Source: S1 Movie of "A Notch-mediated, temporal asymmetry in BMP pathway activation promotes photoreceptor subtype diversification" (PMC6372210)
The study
The authors ask how different neurons arise in the pineal gland of living zebrafish embryos, which contains mainly photoreceptors and projection neurons. They follow individual cells by time-lapse confocal microscopy and test the roles of Notch and BMP signalling.

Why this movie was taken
It belongs to the basic lineage tracing, apparently in a wild-type embryo. Tg(aanat2:GFP) embryos, whose GFP marks photoreceptors, were injected at the one-cell stage with mRNA for Histone2B:RFP, which labels all nuclei. Only the nuclear label is shown here, in gray; black dots mark the manually tracked cell or cells. Embryos were mounted at 14 h post fertilization and stacks of 50 or 60 µm were taken every 8 min for the first 16 h, then every 15 min. For tracked cells, the authors rebuilt movies with one chosen plane per time point, so the view may shift in depth. No clock or scale bar is visible; the exact start time and orientation are not stated.

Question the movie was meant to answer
What does the tracked cell do over time, and what does its history say about how pineal cells are related by lineage?

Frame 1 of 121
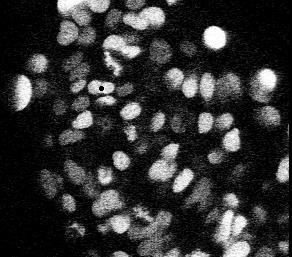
The pineal gland is forming from neuroepithelial progenitors in the dorsal diencephalon, where a small pool of dividing cells will give rise to both light-sensing photoreceptors and the projection neurons that carry their output to the brain. In other work, Notch signalling between neighbouring cells biases such fate choices, and BMP signalling promotes photoreceptor identity. Following one cell through its divisions tests whether the two neuron types come from separate progenitors or can share a recent mother. Histone2B:RFP sits on chromatin, so it reports nuclear position and mitosis but not fate; the aanat2:GFP signal that would identify photoreceptors is not shown.

At the start, the tracked cell is a single cell with an elongated, smooth-edged nucleus lying close against its neighbours, which fits interphase, so its chromosomes have not visibly condensed for division. The surrounding tissue is probably still proliferating: just beside the tracked cell, one neighbour's chromatin forms a narrow, ragged bar, as expected of a metaphase plate seen edge-on, and a similar irregular mass lies deeper among the other nuclei. Dying cells can also condense their chromatin, so only later frames could settle those cases. Nothing yet reveals whether the tracked cell is a progenitor or already committed.

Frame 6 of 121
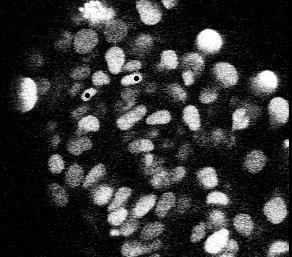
The tracked cell was a progenitor: it enters mitosis and produces two daughters. One frame after its smooth interphase nucleus, its chromatin is clumped and jagged, fitting prometaphase. It then packs into a compact oblique bar, probably a metaphase plate, and by the next frame two separate chromatin masses carry the tracking marks. At 8 min per frame, condensation to segregation takes roughly 16 min, a pace plausible for embryonic neuroepithelium.

The sisters do not stay side by side. They move about two nuclear lengths apart, with another nucleus lying near the gap, while their chromatin regains smooth, elongated outlines as they return to interphase. Spindle elongation probably starts this separation, and crowding by neighbours or nuclear migration may extend it. One sister looks smaller, but the single plane could cut it off-centre, so this is not evidence of asymmetric division.

The neighbour's ragged bar has given way to compact, smooth nuclei, favouring mitosis over death. The sisters' fates remain unknown.

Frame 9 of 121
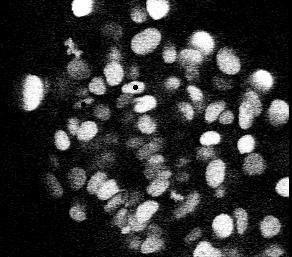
Both sisters are now in interphase, and the wide separation made at division holds rather than growing. Their nuclei keep smooth, slender outlines, and the gap between them barely changes over about 24 min, so most of the parting happened at or just after anaphase. One sister's nucleus thins and then fades almost to background. With a single chosen plane, it has most likely slipped to the edge of the optical section. With no condensed fragments, the frames give no sign of death.

Proliferation continues around them. Off to one side, among loosely spaced nuclei outside the forming gland, two compact, ragged chromatin masses appear as a pair, probably late anaphase or telophase, and within about 16 min two bright, smooth nuclei lie near those positions, as expected of daughters decondensing their chromosomes. A large, very bright nucleus at the tissue margin passes from clumped chromatin to a compact bar, fitting prometaphase to metaphase. Eight minutes later a dense mass there trails a thin chromatin strand toward a second, fainter mass, as in anaphase with a lagging strand, although overlap with a neighbour could mimic it; the strand is gone in the next frame. Whether the tracked sisters will divide again or differentiate remains open.

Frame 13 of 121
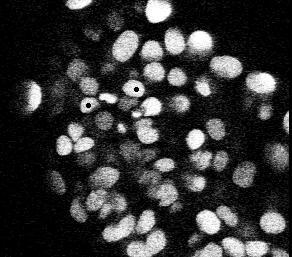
Both sisters are settling into a new interphase, and their nuclei appear to be growing as the chromatin decondenses. The sister that had faded returns within one frame with a smooth, intact outline, which supports its having slipped out of the optical section rather than dying. Over about 32 min both nuclei go from slender outlines to fuller ovals. Post-mitotic swelling would do this, though a more central section could add to it. Their spacing stays nearly constant, so they remain apart without migrating further.

The gap between them is not inert. A neighbour there shows ragged, condensed chromatin for two frames, then a small compact bright body lies nearby, possibly one daughter chromatin set with its partner out of plane. At the tissue margin another cell, much dimmer than the bright one that formed a plate before it, probably completes its own mitosis: a ragged bar becomes a rosette, as if a plate turned face-on, then two small, well-separated masses appear and soften in outline. Other small bright bodies beside the central sister could be dividing or dying cells. The sisters' fates remain unresolved.

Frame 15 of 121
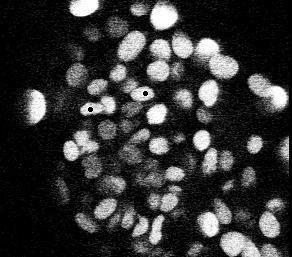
Both sisters remain in interphase about an hour and a half after their mother divided. Neither nucleus shows the clumped chromatin that would announce another mitosis. They keep smooth outlines but change shape: the outer sister's nucleus stretches from a small oval into a slender form pressed against its neighbour, and the central one narrows. Crowding in the packed epithelium could deform them, or a shifted optical section could cut them differently, so their earlier swelling is not clearly continuing. They lie at most slightly farther apart.

The neighbour between them changes more clearly. Over 16 min its thin, bright chromatin body becomes a plump, smooth nucleus, as expected of a daughter decondensing after mitosis, which supports the earlier reading. Of the small bright bodies near the central sister, one compact body remains after 8 min and none after 16. They did not visibly expand into nuclei, so apoptotic fragments are possible, but they may simply have left the plane.

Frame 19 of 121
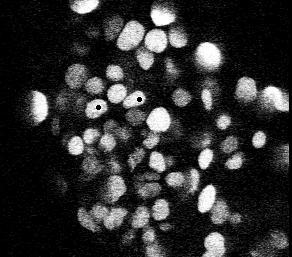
The two sisters draw closer together while staying in interphase, so the separation made at division was not permanent. Their centre-to-centre distance falls by about a quarter over roughly 32 min, mostly in the first 8 to 16 min. Passive rearrangement of the packed epithelium or nuclear movement within each cell could bring them together. The outer sister's nucleus refills from a slender form to a plump oval, which revives the idea of post-mitotic growth, and the neighbour between them also becomes larger and rounder. Neither sister's chromatin condenses.

Just beyond the central sister, a bright neighbour's smooth nucleus draws into a teardrop, then appears large and round. It is probably deforming as it squeezes between cells; rounding before mitosis is possible, but no condensation shows. Deeper still, a compact bright body sits against another nucleus for three frames, then disappears from the plane. Its small size and failure to expand suggest a pyknotic fragment, perhaps engulfed by that neighbour, though overlap in depth could mimic this.

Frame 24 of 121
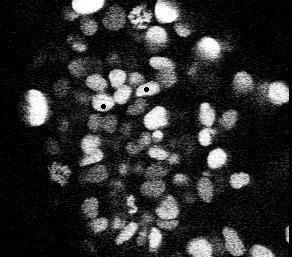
The two sisters stay in interphase, now more than two hours after their mother divided, while cells around them keep cycling. Both nuclei narrow and one dims before refilling with smooth chromatin, so shifting depth explains this better than real shrinkage. Their spacing widens, narrows and widens again, so the approach I described earlier looks like local jostling or sectioning, not sustained movement.

A deeper neighbour probably divides: its ragged chromatin becomes a narrow oblique bar within 8 min, then two separated compact masses 8 min later, and smoother nuclei occupy those positions after another frame. Prometaphase to early interphase thus takes about 24 min, close to the pace of the tracked mother. At the tissue margins, two large nuclei now show coarse, threadlike chromatin, fitting prophase or prometaphase. They may belong to surface cells rather than the pineal.

The bright cell beside the central sister turns angular without condensing, favouring deformation by crowding over premitotic rounding.

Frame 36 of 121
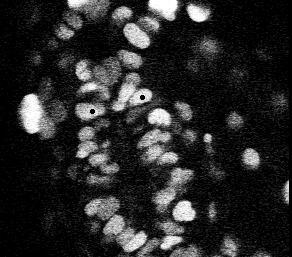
Both sisters remain in interphase about four hours after their mother divided, while several cells around them divide. Neither tracked nucleus shows condensed chromatin. The central sister dims twice and returns with a smooth outline, as expected of a nucleus crossing the edge of the chosen plane. Their spacing holds for about 80 min, then looks slightly wider as the view changes. This long interphase fits either a slow cycle or cell-cycle exit before differentiation.

Both threadlike margin nuclei go on into mitosis: each chromatin mass packs into a compact or ragged bar within 8 to 16 min, and one is followed by a smooth oval nucleus, though its partner is not seen. Within the epithelium, a nucleus in one wall becomes a ragged bar, then 8 min later two short, separate bars that round up over the next frames, a clear metaphase-to-anaphase step. A second ragged mass turns into a ring and then two soft masses, probably another division. A small bright body below the central sister stays compact for about 80 min without expanding, so it is probably an apoptotic remnant.

About 40 min in, nuclei come to flank a nucleus-poor cleft, and it stays for the rest of the interval. Many surrounding nuclei change at the same step, so a new depth probably reveals a lumen or a zone of cell processes rather than one opening quickly. The wall cell divides beside this cleft, as expected if progenitors divide at an apical surface.

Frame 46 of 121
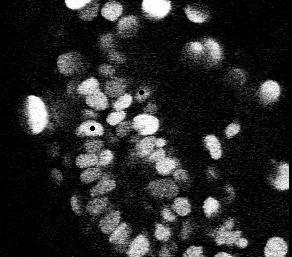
Both sisters stay in interphase, now about five and a half hours after their mother divided, which strengthens the case for a slow cycle or cell-cycle exit without revealing fate. Neither shows condensed chromatin. The central sister fades, refills smoothly, then fades again, so it is still skirting the optical section. The sisters move apart for about 56 min, then part of the gap closes, consistent with local rearrangement or changing depth.

The nucleus-poor cleft persists for the whole 80 min, supporting a real lumen or zone of processes. Many flanking nuclei lie with their long axes pointing toward it, as in a polarised epithelium. At its edge a cell probably divides: its chromatin forms a small ragged rosette, then a dense two-lobed mass 16 min later, then a smoother body before it leaves the plane. This order fits mitosis at the apical side better than death, although two separate daughter nuclei are not seen.

Outside this epithelium, loosely spaced nuclei change position and shape, probably surface or mesenchymal cells moving. Small, intensely compact bodies among them last a few frames, suggesting pyknotic fragments, but mitotic chromatin remains possible.

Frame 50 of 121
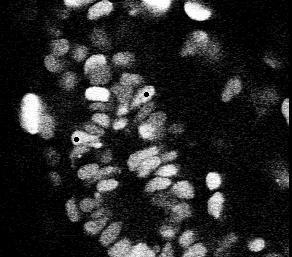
Both sisters are still in interphase about six hours after their mother divided, and they now appear to occupy opposite walls of the epithelium flanking the cleft. The gap between their marks widens mainly over the first 8 min, then fluctuates, so sustained migration is not shown. Their positions suggest the mother's division may have placed daughters across the midline, as happens in the zebrafish neural keel, although the earlier frames did not establish this.

The formerly dim sister refills and tapers. The other stretches into a wedge beside ragged, brighter chromatin in the last frame; crowding or overlap with a neighbour is likelier than prometaphase, but later frames must decide.

The wall facing them looks more ordered: smooth nuclei become slender, parallel ovals with long axes toward the cleft, which supports apicobasal polarity. In the near wall, a small bright-rimmed body appears for one frame, possibly a dying cell with chromatin condensed at its nuclear edge.

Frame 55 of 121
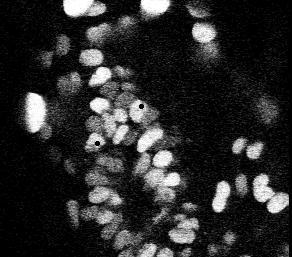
The sisters move closer together while staying in interphase, now more than six and a half hours after their mother divided. The gap between their marks shrinks by roughly 30% over about 32 min, then levels off. Much of this comes from the formerly wedge-shaped sister moving inward past its neighbours, so local rearrangement or nuclear migration is likely, though shifting depth may contribute. Its nucleus is smooth again within 8 min, so the ragged chromatin beside it was not its own prometaphase. The other sister's nucleus fills into a plump oval without condensing.

Several small, smooth nuclei lie between them, at the end of the cleft rather than across it, which weakens my opposite-walls reading. The cleft and its flanking walls persist nearby.

Outside the epithelium, one nucleus stays kidney-shaped for several frames while another elongates and becomes pinched, probably deforming as mesenchymal cells migrate. Two smooth nuclei replace one within 8 min, too fast for the mitotic pace seen here, so movement into the plane is likelier.

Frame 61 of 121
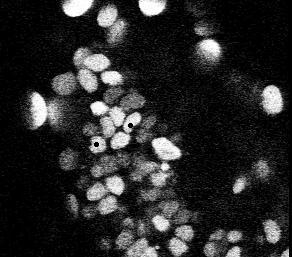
The sisters keep converging while in interphase, now nearly seven and a half hours after their mother divided. The distance between their marks falls by about a third over 48 min, mostly in the first 16 min, then levels off. Together with the previous narrowing, this is more sustained than the earlier jostling. Much of it comes from the sister farther along the epithelium moving toward the other. Cell rearrangement as the gland compacts, or nuclear migration within the cells, could do this, with some contribution from shifting depth. Both nuclei change between angular, flattened and oval profiles without condensing, which further favours a slow cycle or cell-cycle exit; fate remains unseen.

The cleft stays open for about 24 min, then dim nuclei occupy much of it. Many surrounding nuclei change together, so a new plane is likelier than lumen closure.

Outside, a probable mesenchymal nucleus goes from pinched to kidney-shaped to slender, then shrinks, consistent with deformation during migration and exit from the plane.

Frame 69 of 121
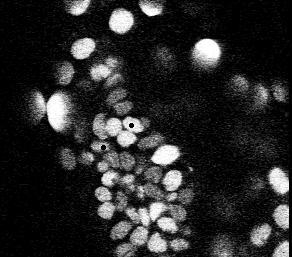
The sisters' convergence pauses, and they now sit in a compact cluster, still in interphase about eight and a half hours after their mother divided. Apart from one brief rebound, the distance between their marks barely changes for nearly an hour, then dips slightly at the end, so they are packed into a shared neighbourhood rather than steadily drawn together. One sister's nucleus lengthens and swings round within the packed cells, probably deformed by neighbours; the other flattens and dims but shows no condensation, so it is more likely leaving the plane than dying. The long interphase still fits cell-cycle exit or a slow cycle.

A nucleus deeper in the epithelium appears split by a dark line, then is a single rounded body 16 min later, so a fold or overlapping nuclei are likelier than anaphase. Still deeper, slender nuclei become visible in a fan pointing toward a common centre. This suggests cells converging on an apical point, revealed partly by changing depth. A small compact body beside the large marginal nucleus persists without expanding, then disappears, fitting an apoptotic remnant.

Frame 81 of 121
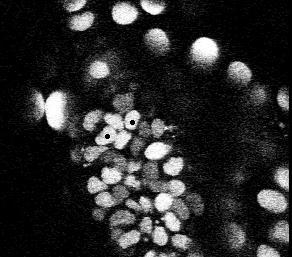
The sisters stay in interphase, now about ten hours after their mother divided, and shift within a tight group that also holds two similarly bright, untracked nuclei. Their marks converge by about 40% over the first 64 min, then rebound, leaving a net approach of roughly 20%. The rebound favours local rearrangement or changing depth over a steady attraction. The sister that had dimmed returns bright and intact within 8 min, confirming that it had not died. It later looks notched, then tapered, without condensing, probably because its neighbours press on it.

I see no convincing division nearby. In the opposite wall, one long oblique nucleus seems to become two, but two touching nuclei were already there 16 min before, so overlap explains it. The lack of mitosis in either sister strengthens cell-cycle exit over a slow cycle, though fate remains unseen. Small compact specks among deeper nuclei at the end may be apoptotic fragments.

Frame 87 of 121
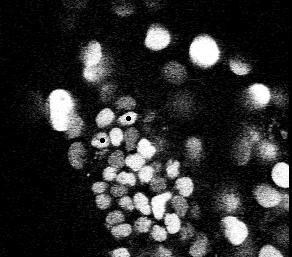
Both sisters remain in interphase nearly 11 hours after their mother divided, keeping their places in the same foursome with two bright, untracked neighbours. This stable neighbourhood supports local jostling rather than dispersal. The distance between their marks fluctuates without a sustained trend, while small gaps open among the four nuclei by the end. One sister's nucleus flattens into a lens and the other tapers; neither forms a condensed plate or separating chromatin masses. Cell-cycle exit remains the likelier reading, although a very slow cycle is possible and fate is still hidden.

Deeper in the epithelium, one bright nucleus changes progressively over 48 min from a plump oval to a wedge with a drawn-out tip. Its outline stays smooth, so it is probably being squeezed as its cell moves or stretches between neighbours, rather than preparing to divide. A nucleus just beneath one sister shrinks to a sliver over several frames, then only grainy signal remains there, which fits exit from the plane better than abrupt death. Scattered compact specks nearby could still be apoptotic debris.

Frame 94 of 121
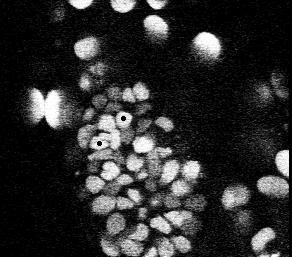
Both sisters remain in interphase, now about 12 hours after their mother divided, and still touch or nearly touch the same two bright neighbours. The distance between their marks fluctuates without a net change, so local packing seems to hold the group while its nuclei deform. One sister's lens-shaped nucleus becomes round. The other swells and narrows, then lies beneath a curved nucleus, separated by a dark line; these are probably overlapping neighbours, not separating chromatids, because no plate precedes them. Continued absence of mitosis favours cell-cycle exit, without showing whether either cell is a photoreceptor or projection neuron.

The deeper wedge-shaped nucleus loses its drawn-out tip and becomes a shorter oval within about 16 min. Its signal then weakens, returns and weakens again, fitting a squeezed nucleus relaxing and crossing the optical plane better than division or death. Two parallel bright masses at the margin resemble anaphase, but they are two adjacent surface nuclei that already lay side by side about four hours earlier; as the plane shifts, one or the other dominates. More nuclei around the sisters probably reflect a depth shift, not new cells.

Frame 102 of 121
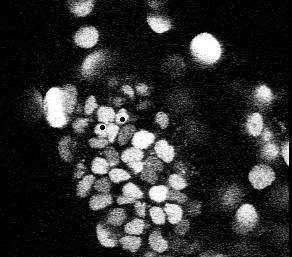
Both sisters remain in interphase almost 13 hours after their mother divided, and their foursome tightens without dispersing. The distance between their marks falls by nearly 40% over about 64 min, in uneven steps. The nuclei themselves approach less than that, since the marks end near their facing edges. The same two bright neighbours stay in contact, so cells are probably repacking as the gland compacts, with some contribution from depth. Within 8 min the curved nucleus and dark line over one sister give way to a single smooth oval, supporting overlap rather than anaphase. Cell-cycle exit remains likeliest; fate is still hidden.

At the margin, the paired bright masses never separate; one fades while a dimmer nucleus appears beside the other, confirming adjacent surface cells. Along the epithelium's far edge, an intensely compact body and scattered specks come and go without expanding, probably apoptotic debris. Deeper, a small bright nucleus becomes plump and smooth. No plate or partner is evident, so entry into the plane is likelier than post-mitotic decondensation.

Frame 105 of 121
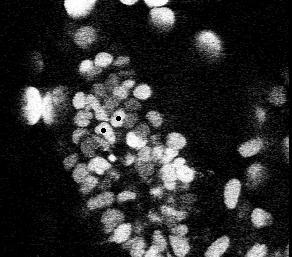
Both sisters stay in interphase, now more than 13 hours after their mother divided, and they hold their places without condensing chromatin, so cell-cycle exit remains likeliest and fate is still hidden. Their marks move slightly apart and then back, ending only about 10% closer, so the tightening I described earlier has not clearly continued. One sister's nucleus goes from a small rounded profile to a larger tapered oval, while the bright neighbour at its flank becomes a hook, then a crescent, and is no longer distinct. That neighbour has probably slid under or over the sister, so part of the apparent enlargement may be overlap.

Deeper, a smooth nucleus becomes notched, then lobed, then whole again. Without a plate or separating masses, squeezing or two overlapping nuclei explain this better than mitosis. A small, intensely compact body appears below the sisters in the last frame, possibly an apoptotic fragment. Crowded nuclei at both ends of the gland probably reflect a new depth, since surrounding nuclei change together.

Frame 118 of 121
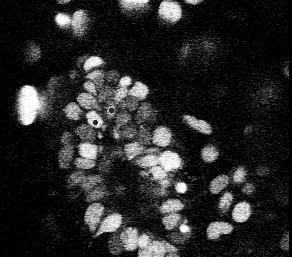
Both sisters stay undivided through roughly 15 hours after their mother's mitosis, which strengthens cell-cycle exit without revealing fate. Their spacing fluctuates around a steady value with no net trend, so the compact arrangement is holding. One nucleus remains bright and smooth; the other dims briefly, recovers, is bright in the frame before last, then fades almost to background within 8 min. With no condensation or fragments, and with surrounding nuclei changing together, it has probably left the chosen plane.

Mitosis is still readable this late, outside the gland. A very bright, large surface nucleus turns lumpy and jagged for about 24 min, then shows chromatin with several arms trailing from one side, as in an anaphase set seen in profile, and 8 min later a small, dense, smooth mass, as in telophase. Its partner set is out of view.

Cell death is more convincing at the gland's edge. A cluster of small, rounded, intensely compact bodies appears, then one compact sphere lies nearby and another is seen farther along. Such clustering fits apoptotic nuclear fragments, although I cannot link them to a parent cell.

A nucleus-poor space broadens deep in the gland, partly refills with nuclei, then reappears larger. This reversal favours changing depth through a lumen or zone of processes over steady cavity growth.

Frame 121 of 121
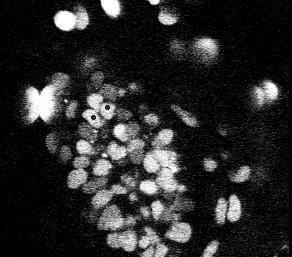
Both sisters finish as intact interphase cells, close together in the gland and undivided for roughly 15 hours after their mother's mitosis. The sister that had almost faded returns bright and smooth-edged within two frames, confirming that it had left the plane rather than died. A similarly bright, untracked nucleus still nestles against the pair, and the sisters' spacing changes only modestly, so local packing holds them. Cell-cycle exit remains likeliest. The lineage shown is one progenitor yielding two long-lived, undivided daughters; whether they share a fate or become a photoreceptor and a projection neuron needs the aanat2:GFP signal.

Nuclei fill much of the deep nucleus-poor space within two frames, too fast for proliferation and therefore probably a depth shift. At the surface, the small dense mass left by the dividing cell becomes a larger, round, smooth nucleus, as expected of a daughter decondensing its chromosomes, which supports the mitosis read before. Outside the gland, two slender nuclei come to lie in parallel, but both were smooth and complete beforehand, so they are not a new division. One compact sphere at the gland's edge shrinks and dims, fitting apoptotic debris being cleared or leaving the plane.

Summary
The pineal gland forms from a polarised neuroepithelium in which progenitors divide and their daughters become neurons. In other work, photoreceptors and projection neurons come from the same precursors, with Notch inhibiting the projection neuron fate and BMP inducing the photoreceptor fate [PMC3909122], but Histone2B:RFP reports only nuclear position and chromatin state. The tracked progenitor condensed its chromatin, formed a probable metaphase plate and had segregated it well before frame 6 (within about 24 min of the start), with condensation to segregation taking roughly 16 min. Several neighbours also divided during the first four to five hours, at least one of them beside the central cleft.

The sisters parted quickly, with other nuclei between them, and stayed in interphase for about 15 h. Their spacing held for nearly four hours, widened to its greatest value by about frame 50 (about 6.5 h), when they flanked one end of the cleft, and then fell. They came together unevenly, sharing a compact group by frame 87 (about 11.5 h) and lying nearly side by side by frame 121 (about 16 h), at roughly a fifth of their greatest separation. Cell repacking probably did this, although the changing optical plane makes distances approximate. Prolonged interphase suggests cell-cycle exit and differentiation, neither of which was measured directly.

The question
The movie answers the question partly. The tracked cell was a progenitor that divided once: frame 1 shows one interphase nucleus, and frame 6 and its preceding frames show condensation, a probable plate and two daughters. Frames 9 to 121 show no further division, so the two cells are sisters from a final division within the observed period. When either sister faded, it later returned intact, which argues against death.

The movie does not show whether the sisters became two photoreceptors, two projection neurons or one of each, because aanat2:GFP and a projection-neuron marker are absent. One lineage also cannot show how common this pattern is. The study's second movie is labelled as a division giving one photoreceptor and one other cell, so mixed pairs do occur.

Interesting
1. The sisters separate at division, then end close together. Gland compaction could bring them back, or sister contact or adhesion could help, perhaps allowing Notch signalling between them. I am confident of the final proximity, less so of the cause. In the study's second movie, sisters also part at division but soon touch and later move apart, so ending close together is not a general outcome. Full 3D tracking of sister and unrelated pairs, with membrane and Notch reporters, would test this.

2. Convincing mitoses in the epithelium cluster in the first five hours, while later frames show none near the sisters. A surface cell visibly divides near the end (by frame 118), so mitosis could still be recognised. Neighbouring progenitors may leave the cycle within a shared window. Confidence is low to moderate, because one plane misses divisions. A live cell-cycle reporter or EdU pulses at successive ages would test it.

3. Small, intensely compact bodies recur, including a late cluster at the gland's edge. They could mark apoptosis that adjusts cell number, or debris from surrounding tissue. Death is moderately likely; its source and role are uncertain. Live annexin V or active-caspase imaging, then blocking apoptosis and counting pineal neurons, would test this.

